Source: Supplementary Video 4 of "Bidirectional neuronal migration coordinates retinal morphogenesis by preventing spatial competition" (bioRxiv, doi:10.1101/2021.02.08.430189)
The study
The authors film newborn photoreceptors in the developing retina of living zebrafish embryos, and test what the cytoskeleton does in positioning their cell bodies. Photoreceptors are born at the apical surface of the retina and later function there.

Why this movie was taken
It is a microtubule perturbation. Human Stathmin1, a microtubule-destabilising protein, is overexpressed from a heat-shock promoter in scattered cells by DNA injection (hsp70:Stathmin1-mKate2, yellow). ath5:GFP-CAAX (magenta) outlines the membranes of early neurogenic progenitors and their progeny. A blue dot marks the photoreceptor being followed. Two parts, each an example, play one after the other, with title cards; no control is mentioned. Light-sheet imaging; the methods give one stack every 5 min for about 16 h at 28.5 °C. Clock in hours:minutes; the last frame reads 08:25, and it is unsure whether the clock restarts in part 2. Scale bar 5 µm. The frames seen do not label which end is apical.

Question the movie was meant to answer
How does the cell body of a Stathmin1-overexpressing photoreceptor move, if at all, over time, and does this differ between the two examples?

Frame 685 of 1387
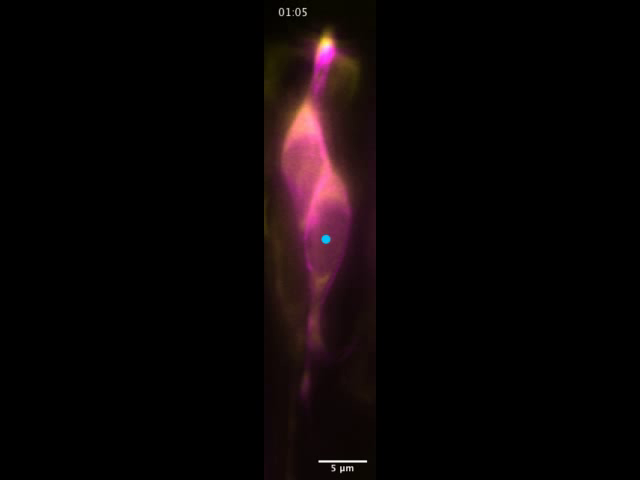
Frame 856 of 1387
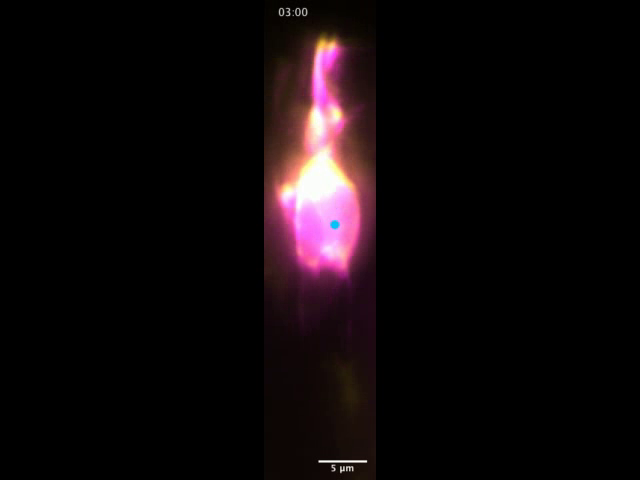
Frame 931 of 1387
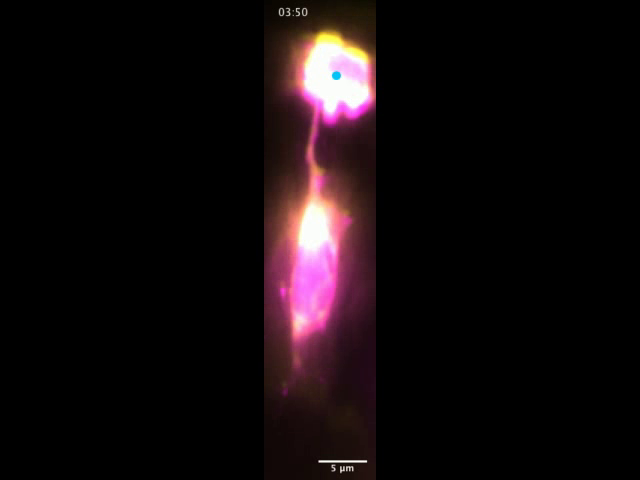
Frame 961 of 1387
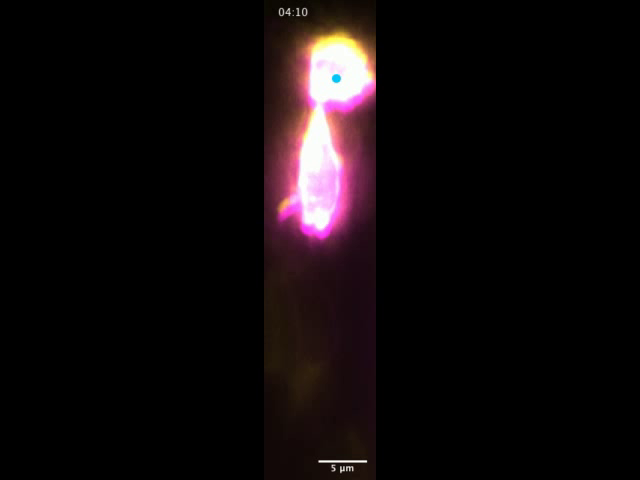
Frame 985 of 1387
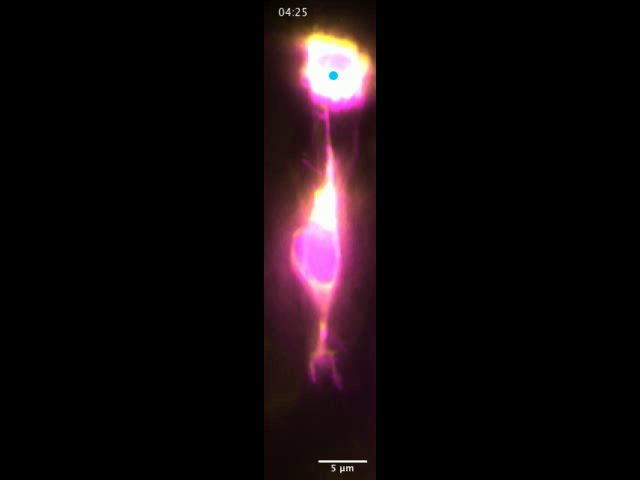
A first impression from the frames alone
Loss of direction looks like an oscillation whose period lengthens, not a random walk. Seen: basal turning points at about 01:15, 01:35, 02:10 and 02:50, and apical ones at about 01:25, 01:55, 02:30 and after 03:15. Successive intervals grow from about 20 to 35 to 40 min, with runs of 5-13 µm and similar peak speed both ways. Known: microtubule depolymerisation can induce cortical contractility oscillations in cultured cells. Inference: microtubules may normally suppress a slow Rho/actomyosin relaxation oscillator that shuttles cytoplasm and nucleus between the two ends, so Stathmin1 would unmask an oscillator rather than just remove a motor. Only three or so cycles at 5 min sampling, with cell overlap, so periodicity is tentative.

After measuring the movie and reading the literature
Stathmin photoreceptor swings back and forth, rhythm unproven
One newborn fish photoreceptor that makes a microtubule-weakening protein moves in and out several times before settling at the surface; the authors already plot these swings, and a rhythm with a lengthening period is not established.

The rhythm claim lacks its decisive tests: no Rho or myosin was imaged in these cells, no ROCK inhibition was done on a swinging cell, and only one cell could be measured from film. The statistical tests that could be run mostly went against it.

Newborn zebrafish photoreceptors normally make one trip from the apical surface and back. The authors report that the outward leg needs microtubules and the return needs Rho-ROCK and myosin. In part 2 a Stathmin1-overexpressing photoreceptor reverses several times before docking.

Those reversals are real in this cell (1 of 1). The dot turns basally at 75, 95, 130 and 170 min and apically at 85, 115 and 150 min, with runs of about 5-13 µm. The lower edge of the sister pair turns at nearly the same times at three of four thresholds. No extra swing above 5 µm appears in 0 of 3 control tracks or in the stalled Stathmin1 cell. Among printed Stathmin1 traces, 2 of 8 swing repeatedly by more than 5 µm, and printed controls also contain reversals, so the behaviour is not general.

The dot's steps persist, then reverse; the trough reaches p = 0.02-0.045 against shuffled steps and a persistent walk, uncorrected and in a chosen window. Against rhythm: spectral peak p = 0.30-0.82, seven turns against 6.4 expected, and three rising intervals in 11-12% of null traces with enough turns. The pair edge (p = 0.23) and the second swinging cell (p = 0.07-0.24) are not significant, and 0 of 2 other cells lengthen robustly. A strictly memoryless walk fits this cell poorly, but an irregular persistent or confined walk is adequate.

By eye both sisters shorten near 01:55 and 03:15, and the sister rises once more after the photoreceptor docks. Including that turn gives basal intervals of 20, 35, 40 and 65 min at one threshold; four rising intervals are found in 1.8% of confined-walk traces with enough turns. That count is post hoc, joins two cells and fails at threshold 30. Identity is uncertain, because the dotted cell passes from lower to upper around 02:25 and colour could not settle it. The drift check also failed.

The source prints this track in Extended Data Fig. 3F and calls the movement erratic. Fig. 5H-I and Extended Data Fig. 5E-H, tissue-wide Stathmin panels, remain unopened because the call budget is spent. Directional oscillations after microtubule loss are known in channel-confined dendritic cells.

Seen: irregular large reversals, already plotted. Untested: cause, mechanism and any clock.

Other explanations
1. Unmasked Rho/actomyosin oscillator with lengthening period (about 12%). For: autocorrelation trough at 15 min; pair-edge basal intervals 20, 35, 40, 65 at threshold 50, four rising intervals in 1.8% of confined AR(1) traces with enough turns. Against: n = 1; post hoc; last interval belongs to the sister alone; pair-edge trough p = 0.23; spectral peak ordinary; threshold 30 not monotonic; second swinging cell not significant; 0 of 2 other cells lengthen robustly; no alternating Rho or myosin data. 
2. Coupling of sisters with apposed apical contacts, or shared pushing by neighbours (about 18%). For: pair edge and dot turn together; both bodies shorten at 01:55 and 03:15 by eye. Against: correlation partly forced; sister was not tracked on its own during overlap; it makes one further rise (235 to 250 min) after the dotted cell has docked. 
3. Dot moved between sisters at an overlap (about 5% as whole cause; perhaps 25% for distorting the third cycle or final identity). For: dotted cell is the lower until about 02:20 and the upper from 02:30 to 02:55. Against: pair-edge turns do not need identity. Colour-ratio test was uninformative. 
4. Drift or spliced frames (about 5%): tip fixed by eye, clock continuous, but the automatic drift check failed.

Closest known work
Nearest: PMC7265309 (opened, passages). Dendritic cells without microtubules in straight channels frequently change direction; a video legend notes 'directional oscillations of nocodazole only-treated cells', with a nocodazole plus ROCK-inhibitor condition. Same: one-axis movement, microtubule loss, reversals. Differs: leukocytes in vitro; no lengthening period in the passages read. What is left as new here: such large reversals in a tethered newborn photoreceptor in vivo, already plotted in the source paper, and the pair-level turning times, n = 1 pair. 
PMC2791877 (opened): retinal progenitor nuclei move stochastically, without microtubules too, driven by actomyosin. Its lack of a large change in Colcemide is evidence against a general unmasked oscillator in retinal cells, though cell type differs. 
PMC8356022 (opened): mouse photoreceptor nuclei cyclically move apically by dynein-1. Same: repeated photoreceptor movements; differs: requires the microtubule motor. 
PMC5767219 (review, opened): ganglion cells need apical stabilised microtubules and can change migration mode. The original paper could not be opened. 
Abstract only: PMC2705188, PMC5865161.

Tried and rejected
Periodogram on the dot: no peak above any of three nulls. Autocorrelation on the pair edge (p = 0.23-0.24) and on the hand-read magenta cell (p = 0.07-0.24): not significant. Green/blue ratio for sister identity: uninformative, owing to saturation and within-cell gradients. Background-blob and tip drift check: failed, discarded. Edge threshold 30: noisy early and not monotonic; reported, not used for turning times. Video S5: no single-cell tracks. Not run: lag-1 persistence and edge measure on control cells, independent track of the sister nucleus. Video S6 first point (-12 µm) is a false detection.

